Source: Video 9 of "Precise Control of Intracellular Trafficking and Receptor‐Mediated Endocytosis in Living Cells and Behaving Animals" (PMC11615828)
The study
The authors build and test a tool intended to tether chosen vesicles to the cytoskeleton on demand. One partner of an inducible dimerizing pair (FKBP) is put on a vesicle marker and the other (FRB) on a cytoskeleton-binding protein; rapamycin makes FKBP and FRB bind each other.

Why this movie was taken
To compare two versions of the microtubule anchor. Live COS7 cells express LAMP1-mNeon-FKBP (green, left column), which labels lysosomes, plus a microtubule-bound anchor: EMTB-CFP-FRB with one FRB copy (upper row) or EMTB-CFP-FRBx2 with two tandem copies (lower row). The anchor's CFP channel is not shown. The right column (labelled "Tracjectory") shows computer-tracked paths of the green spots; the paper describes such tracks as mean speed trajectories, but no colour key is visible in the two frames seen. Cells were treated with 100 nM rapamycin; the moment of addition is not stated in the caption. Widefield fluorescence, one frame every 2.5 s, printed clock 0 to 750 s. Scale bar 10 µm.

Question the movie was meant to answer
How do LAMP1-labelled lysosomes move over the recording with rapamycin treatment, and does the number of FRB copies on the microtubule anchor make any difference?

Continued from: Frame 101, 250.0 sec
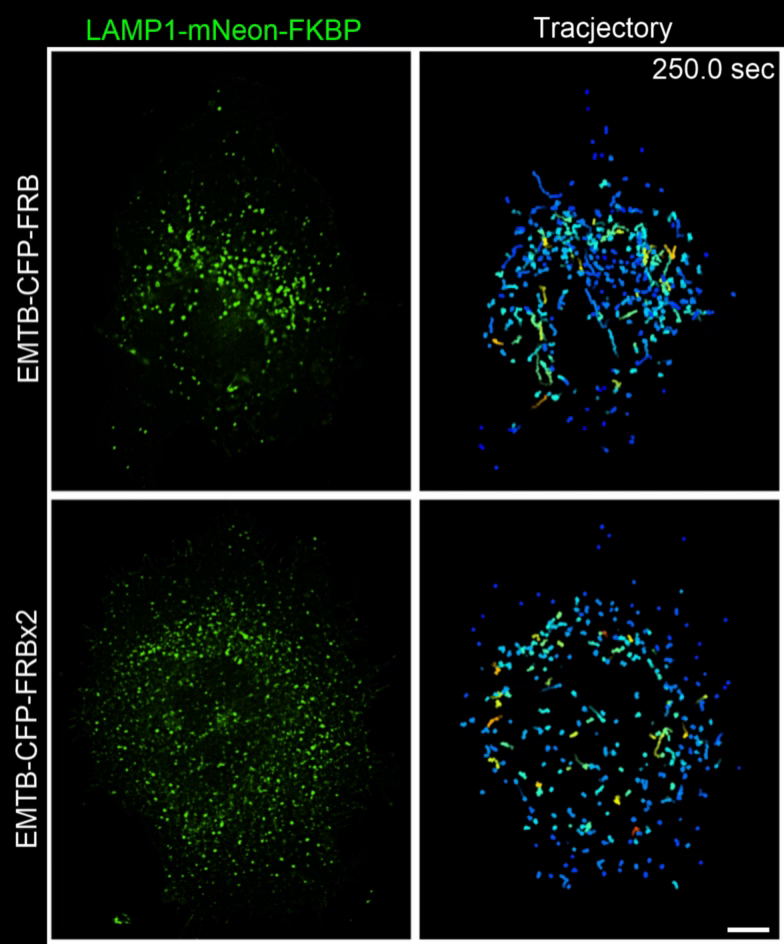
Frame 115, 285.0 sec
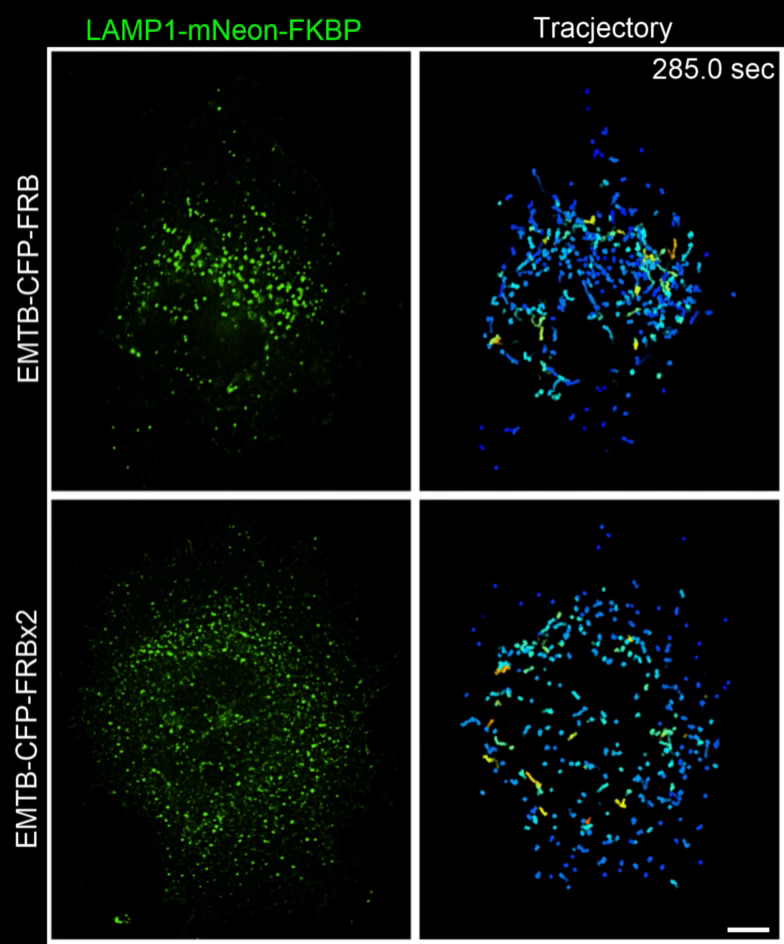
Stop-and-go transport continues in both cells, with perhaps slightly fewer long runs in the single-FRB cell. Its trails beside the dim, probably nuclear area shorten as old segments expire, but after about 272 s a path of several micrometres appears at the far end of this area from the central cluster. The lysosomes' average frame-to-frame speed remains within its earlier range, so the small dip in runs looks like ordinary fluctuation.

The lysosome that ran outward from the cluster has stopped at the outer end of its curved path. The trail expires from the cluster end first and its outer tip lasts longest, as expected for one outward run followed by a pause, probably kinesin-driven.

In the FRBx2 cell, a fast-class path grows to a few micrometres along the dense ring, and a slower-class one extends at its outer border. Its runs are at least as frequent as in earlier intervals, while most lysosomes remain confined. Neither cell shows an abrupt arrest or redistribution of LAMP1, and the single-FRB cell is still the more mobile of the two.

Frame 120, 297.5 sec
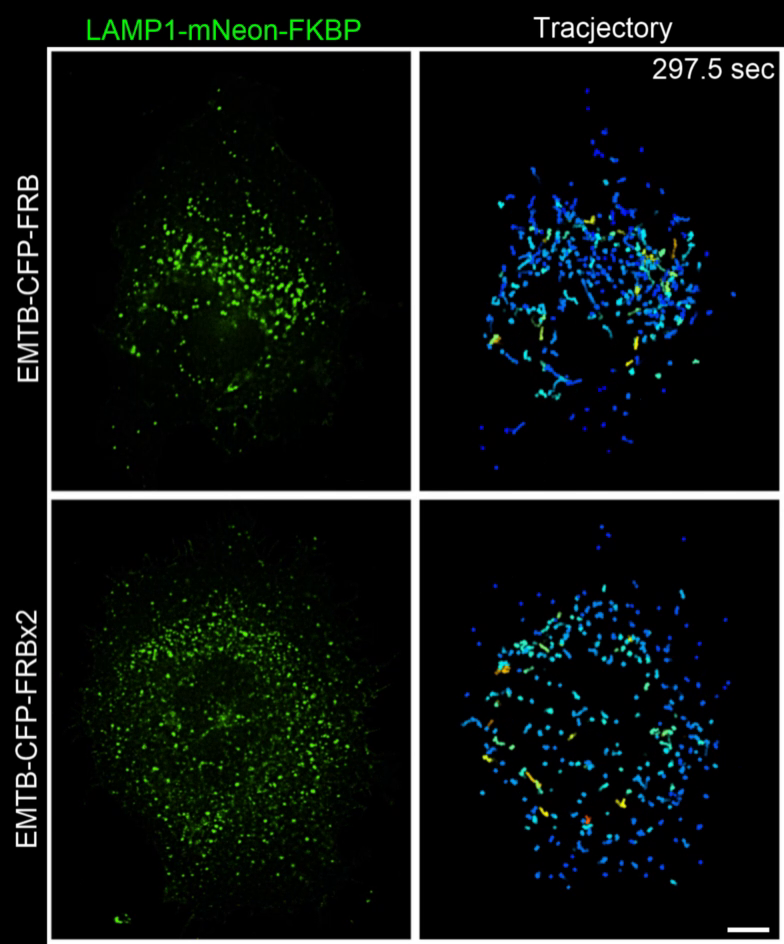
Motors keep moving lysosomes at close to their usual pace in both cells during this short interval, although only a few displacements are long. In the single-FRB cell, a slow-class path at the far end of the dim, probably nuclear area lengthens by a micrometre or two along a fairly straight line, compatible with a motor pulling along a microtubule. Another path in the far periphery also grows slightly. On the nuclear flank, a fast-class spot appears by about 292 s just beyond an existing fast path, then becomes a short segment; this could be a newly tracked neighbour or the same lysosome jumping ahead.

In the FRBx2 cell, the fast-class trails barely change, so those few organelles have probably paused or are only jiggling after their earlier runs. The rest of its LAMP1 puncta move as much from frame to frame as they did minutes ago, so these pauses are the ordinary halts of stop-and-go transport. There is no arrest in either cell and no effect of the second FRB to see.

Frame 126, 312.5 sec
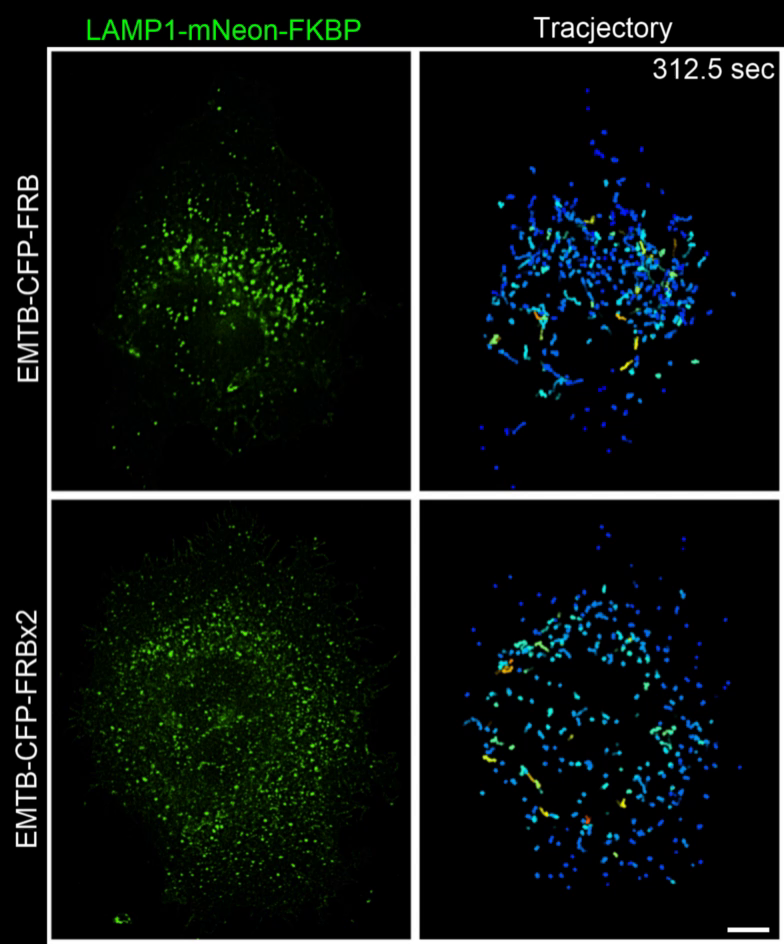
Rapamycin reaches these cells only now: the movie marks its addition at 300 s. Everything before was therefore baseline, so the earlier lulls and the mobility difference between the cells cannot be rapamycin-induced tethering, as I had considered.

Lysosomes in the single-FRB cell slow almost at once. Within the first 12.5 s their average frame-to-frame speed drops from about 0.07 to 0.045 µm/s, as expected if LAMP1-FKBP is already being linked to FRB on microtubules. The trails do not yet show this because each holds about the last 70 s. Some movement remains: beside the dim, probably nuclear area, a fast-class path extends by a micrometre or two, and short new fast-class segments appear on both flanks of this area.

In the FRBx2 cell, lysosomes still move at nearly their baseline pace. Rapamycin must mix, enter the cells and join FKBP to FRB; in the study's own FRET recording, binding to microtubules appears within about 10 to 30 s, so both responses are plausible in time. The FRBx2 cell's puncta look dimmer while fine edge protrusions sharpen, probably a focus shift rather than lysosome loss.

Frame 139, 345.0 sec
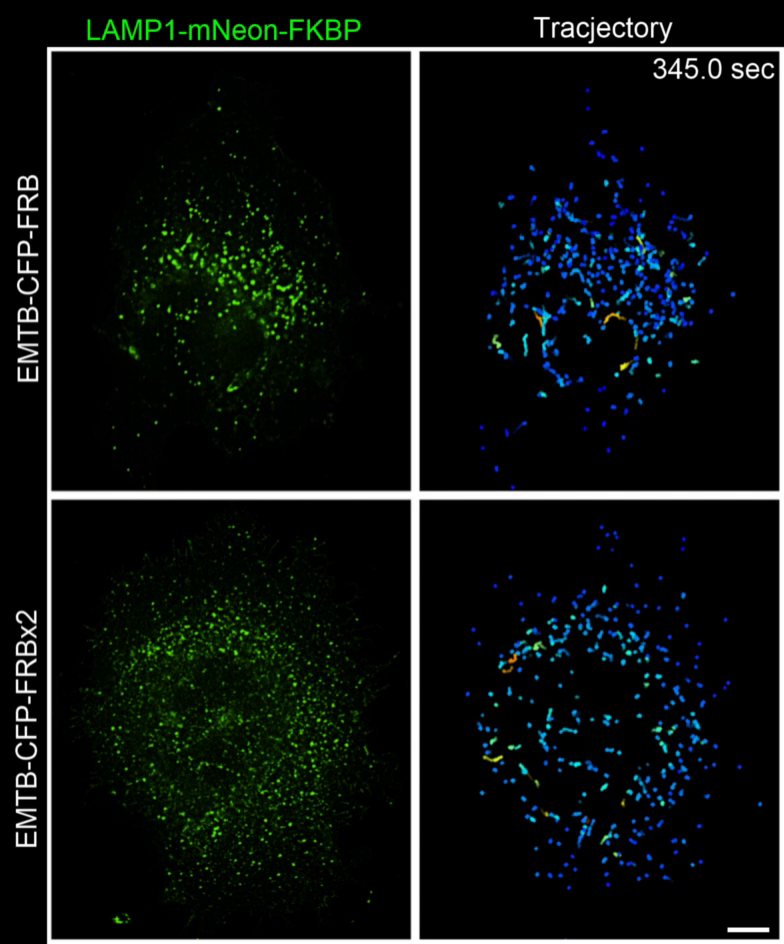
Lysosome transport in the single-FRB cell has largely stopped about 45 s after rapamycin addition, most likely because FKBP on LAMP1 has bound FRB on microtubules. Only about a tenth of the movement that rapamycin removes is still present, after a baseline that stayed level until addition. Trails throughout its central cluster now shrink toward dots as segments older than about 70 s expire and almost no new runs replace them, while the puncta stay in place. These organelles have stopped travelling, rather than being lost.

Not every lysosome is held. On the border of the dim, probably nuclear area, a fast-class path arcs along the edge by roughly 3 µm, mostly by 330 s, then stops growing. A motor probably drove this run before a pause or a tether ended it.

The FRBx2 cell responds more slowly. Its older fast-class trails also fade, but it keeps roughly half to two thirds of the movement it will lose, and new displacements still appear, including one of a few micrometres in the outer cytoplasm. The second FRB therefore gives no faster arrest here. Slower rapamycin arrival, a different anchor level or many more lysosomes to capture could each explain the lag.

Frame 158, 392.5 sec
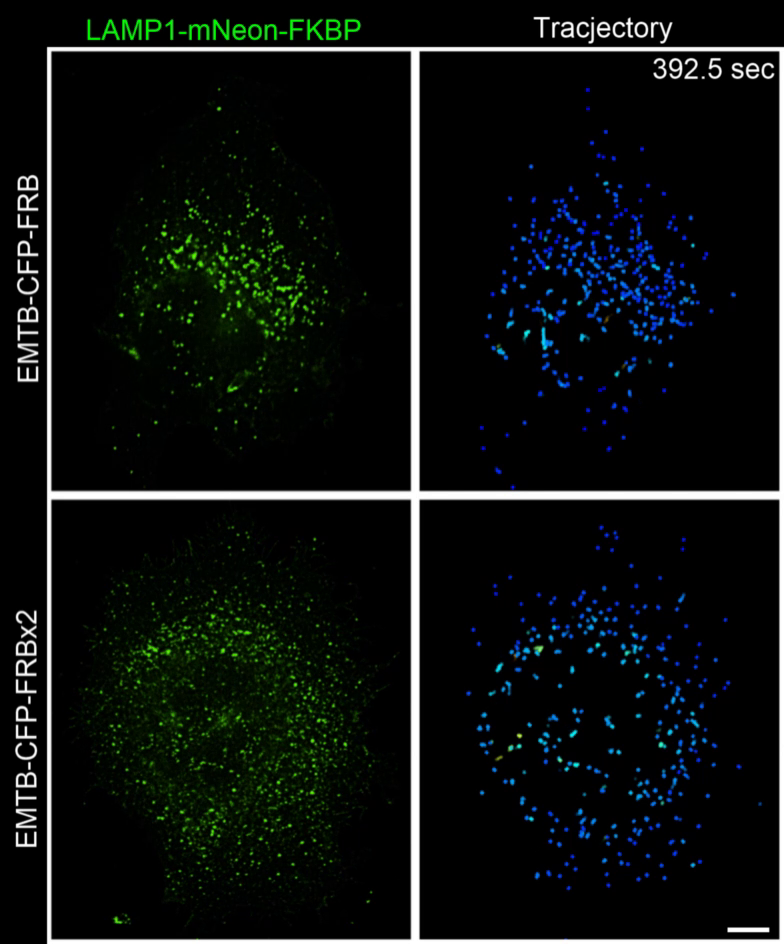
Lysosomes in the single-FRB cell are now almost all held, about 90 s after rapamycin, while those in the FRBx2 cell are still losing mobility. Trails across the single-FRB cell's central cluster and the FRBx2 cell's ring shrink steadily to dots as old segments expire. Most tracked spots persist and the LAMP1 puncta keep their arrangement, so the organelles are held in place rather than lost or gathered. That fits static links resisting both kinesin and dynein, and baseline lulls never emptied the trails this completely. In a DMSO-treated cell from the same study, LAMP1 puncta keep moving for over a minute after addition, so imaging or liquid addition alone does not stop them.

Some movement remains. Beside the dim, probably nuclear area of the single-FRB cell, one small lysosome creeps 3 to 4 µm along the nuclear flank, mostly after 365 s at about 0.1 µm/s. It may carry few links, or be dragging them. In the FRBx2 cell, roughly a third of the motility that rapamycin removes is still present, and a few short fast-class segments remain. One FRB copy is clearly sufficient here; the two-copy cell is following the same course later.

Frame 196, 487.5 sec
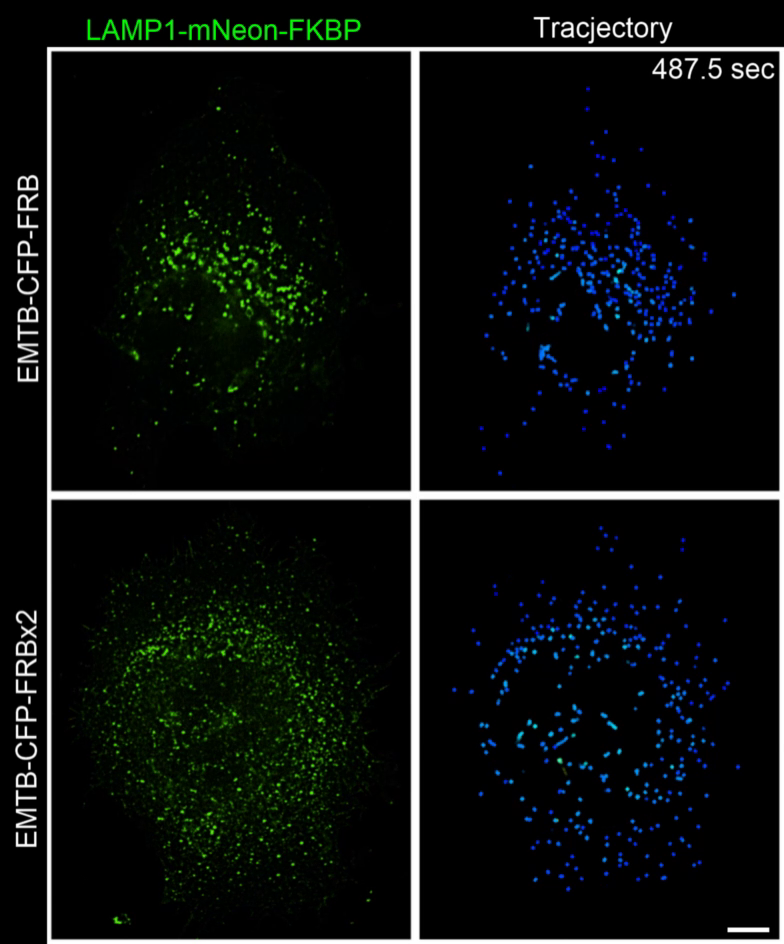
The FRBx2 cell now catches up: its lysosomes lose most of their remaining mobility by about 450 to 475 s, two and a half to three minutes after rapamycin, while those in the single-FRB cell stay held. The near-arrest outlasts the baseline lulls, which gave way to new runs, as expected if rapamycin-bridged FKBP and FRB rarely come apart once joined. LAMP1 puncta keep their arrangement, and most remaining tracks are slow-class dots.

The last exceptions shrink too. Beside the probable nuclear area of the single-FRB cell, the lysosome that crept along the flank has joined a small group of puncta, and its path collapses by about 440 s into a folded patch as the group shifts slowly together. In the FRBx2 cell, a fast-class path inside the ring lengthens by a couple of micrometres around 405 to 435 s, then fades without a successor. Short mid-speed tracks remain there, perhaps from loosely held lysosomes or imprecise tracking of dim puncta.

One FRB copy still appears sufficient, with no visible gain from two. A level baseline followed by a fall timed to rapamycin makes light damage an unlikely cause.

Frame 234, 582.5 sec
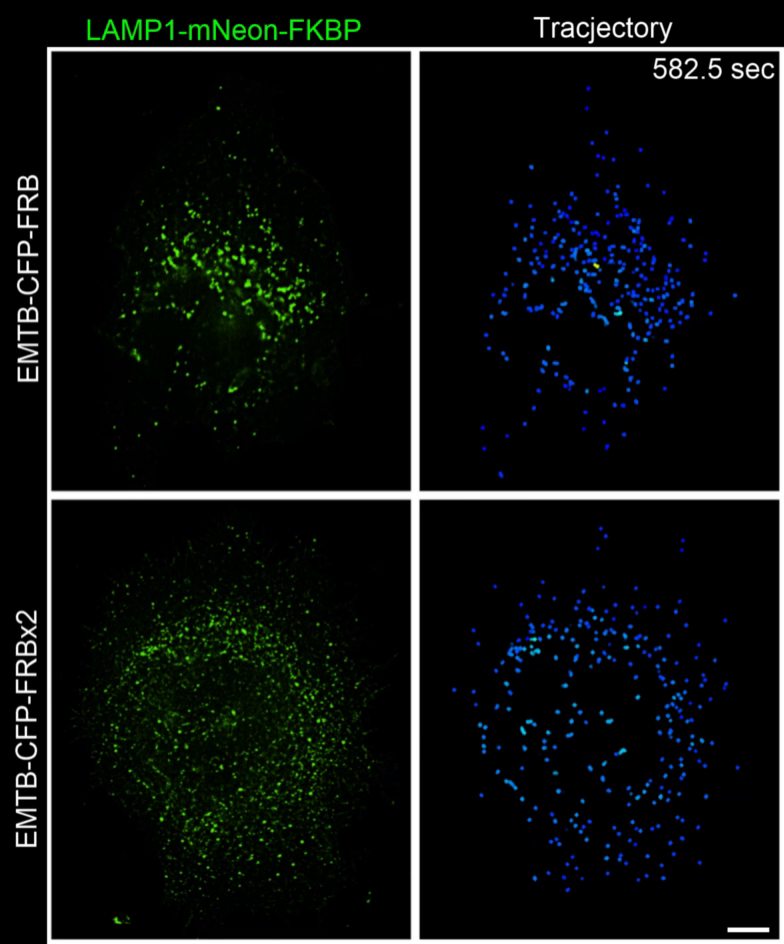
Lysosomes in both cells remain held nearly five minutes after rapamycin, as expected if FKBP–FRB links keep them on the microtubule lattice against motor pull. Almost all tracked organelles stay as dots in the same arrangement, and no long run starts over these 95 s.

The remaining movement is local and brief. In the single-FRB cell, the folded patch beside the probable nuclear area resolves into separate dots by about 550 s; it is a small group of neighbouring lysosomes that have now mostly settled. On the opposite nuclear flank, a short fast-class segment appears around 520 s and then shrinks. A top-class spot appears in the central cluster near 567 s but barely extends, so it may be a brief jump or a tracking switch.

In the FRBx2 cell, the short tracks inside the ring mostly contract to dots, suggesting that its residual movement is fading too. Motility in both cells has reached a low plateau, so the two anchors now look similarly effective despite the slower onset with two copies.

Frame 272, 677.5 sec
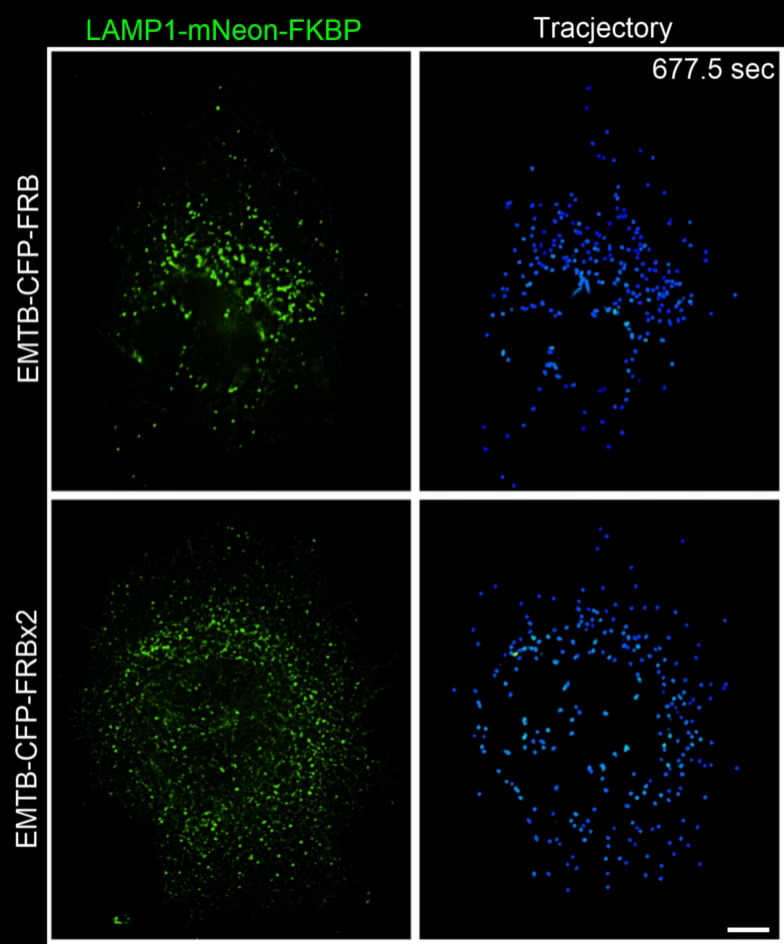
Most lysosomes stay tethered more than six minutes after rapamycin, but the hold in the single-FRB cell is not complete. Between the central cluster and the probable nuclear area, two lysosomes creep toward the inner edge of the cluster by different routes. One forms a straight path of several micrometres, clear by about 597 s. The other sets off from beside the nuclear area at about 595 s and covers nearly 5 µm before merging with the cluster around 647 s, so their two trails converge at a sharp angle. Both trails then shorten from their nuclear ends. The direction suggests dynein, and the pace of roughly 0.05 to 0.1 µm/s is well below the baseline runs, as if motors were dragging against links; these organelles may carry little LAMP1-FKBP or lie where EMTB is sparse. Slow shifting of the microtubules themselves could also contribute.

The top-class spot in the cluster never extends and fades by about 660 s, so it was probably a tracking jump.

In the FRBx2 cell, lysosomes remain dots, with only short segments and no comparable path. Two FRB copies might hold more firmly, but two escapes in a cell that was already more mobile cannot show this. The renewed motion argues against a complete loss of motor function.

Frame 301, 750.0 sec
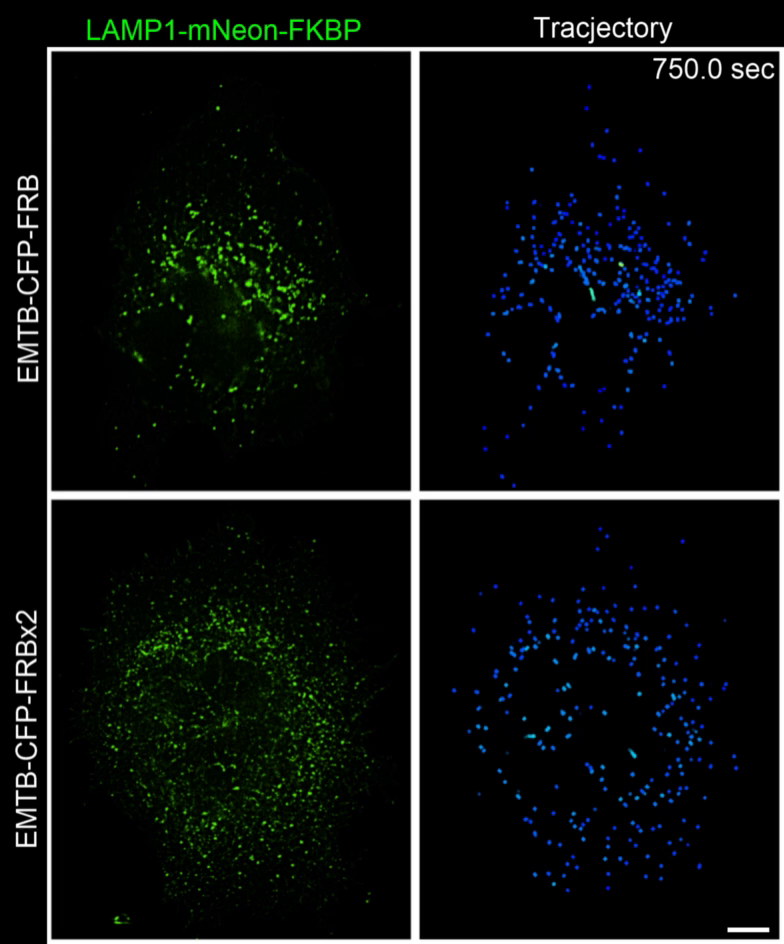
Tethering still holds most lysosomes at the end, 7.5 minutes after rapamycin, but motors continue to move a few in the single-FRB cell. A small, dim lysosome lying over the probable nuclear area moves toward the inner edge of the central cluster, in line with one of the earlier trails. Its fast-class track starts near 712 s and grows at the cluster end to about 3 µm by 750 s. The inward direction suggests dynein, and it may be following the same microtubule as the lysosome before it. At about 0.08 µm/s, it advances more slowly than the baseline runners, perhaps because links drag on the motor. The larger lysosomes already at the cluster edge shift only slightly.

In the FRBx2 cell, two short segments inside the ring lengthen by a micrometre or two, while nearly all other tracked lysosomes remain dots.

LAMP1 distribution is preserved in both cells. The movie supports immobilization with either anchor, faster in the single-FRB cell; it does not show that the second FRB helps, given unequal baselines and one cell each.

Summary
Kinesin and dynein move lysosomes along microtubules in stop-and-go runs. LAMP1 carries FKBP and EMTB holds FRB on microtubules, so rapamycin should add static links that resist both motors. Before its marked addition at 300 s, some lysosomes in the single-FRB cell ran several micrometres at up to about 0.5 µm/s, while many others stayed confined. The FRBx2 cell was less mobile but made occasional runs, one of about 5 µm near 90 s. Average motility stayed level in both cells until addition.

After addition, lysosomes in the single-FRB cell slowed within about 10 s and had largely stopped by 345 s. Those in the FRBx2 cell slowed more gradually: they had lost about half of the eventual drop after roughly a minute and reached a low plateau by about 450 to 475 s. Trails lag behind because they show about the last 70 s. The puncta largely kept their arrangement, as expected if they were held where they stood, and the hold lasted to 750 s. In the single-FRB cell a few lysosomes still crept several micrometres toward the central cluster, around 575 to 650 s and from about 712 s; the FRBx2 cell's late tracks showed only short shifts.

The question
The movie answers the first half clearly and the second only partly. Lysosomes travel by intermittent runs before rapamycin (80 and 250 s) and are nearly immobile afterwards (from about 345 s with one FRB copy, about 475 s with two) to the end (750 s). Tethering is the likeliest cause: the fall follows 300 s of level baseline, starts with rapamycin, and is not seen in the study's DMSO recording, although this movie itself has no untreated or anchor-free cell.

Both anchors reach a similar near-arrest, so one FRB copy is sufficient. Two copies gave no faster arrest; here it was slower. The few late creeping lysosomes appear in the single-FRB cell, which would fit a firmer hold by two copies. With one cell each, different baselines and lysosome numbers, and anchor levels not shown, neither difference can be assigned to copy number.

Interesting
1. A few lysosomes in the single-FRB cell still creep inward after 575 s at about 0.05 to 0.1 µm/s. Their shared direction suggests dynein, perhaps pulling against or breaking a few links, though sliding microtubules could carry them. The movement is certain, its cause is not. Relating each lysosome's mNeon signal and local CFP to its later speed would test this.

2. The FRBx2 cell stopped about a minute later than the single-FRB cell. Slower drug arrival, less anchor, or more lysosomes and LAMP1-FKBP to capture could explain it. The delay is clear here, but its cause is a guess. Many cells matched for CFP and mNeon, with rapamycin perfused evenly, would show whether it follows copy number.

3. Outermost lysosomes were the slowest at baseline in both cells, though one ran about 5 µm inward between 182 and 205 s. In the single-FRB cell those at mid-distance moved most. The outermost may be anchored to actin or sit where microtubules are sparse. The pattern is fairly certain, the mechanism speculative. Co-imaging microtubules and actin, then depolymerizing actin, would help separate these.

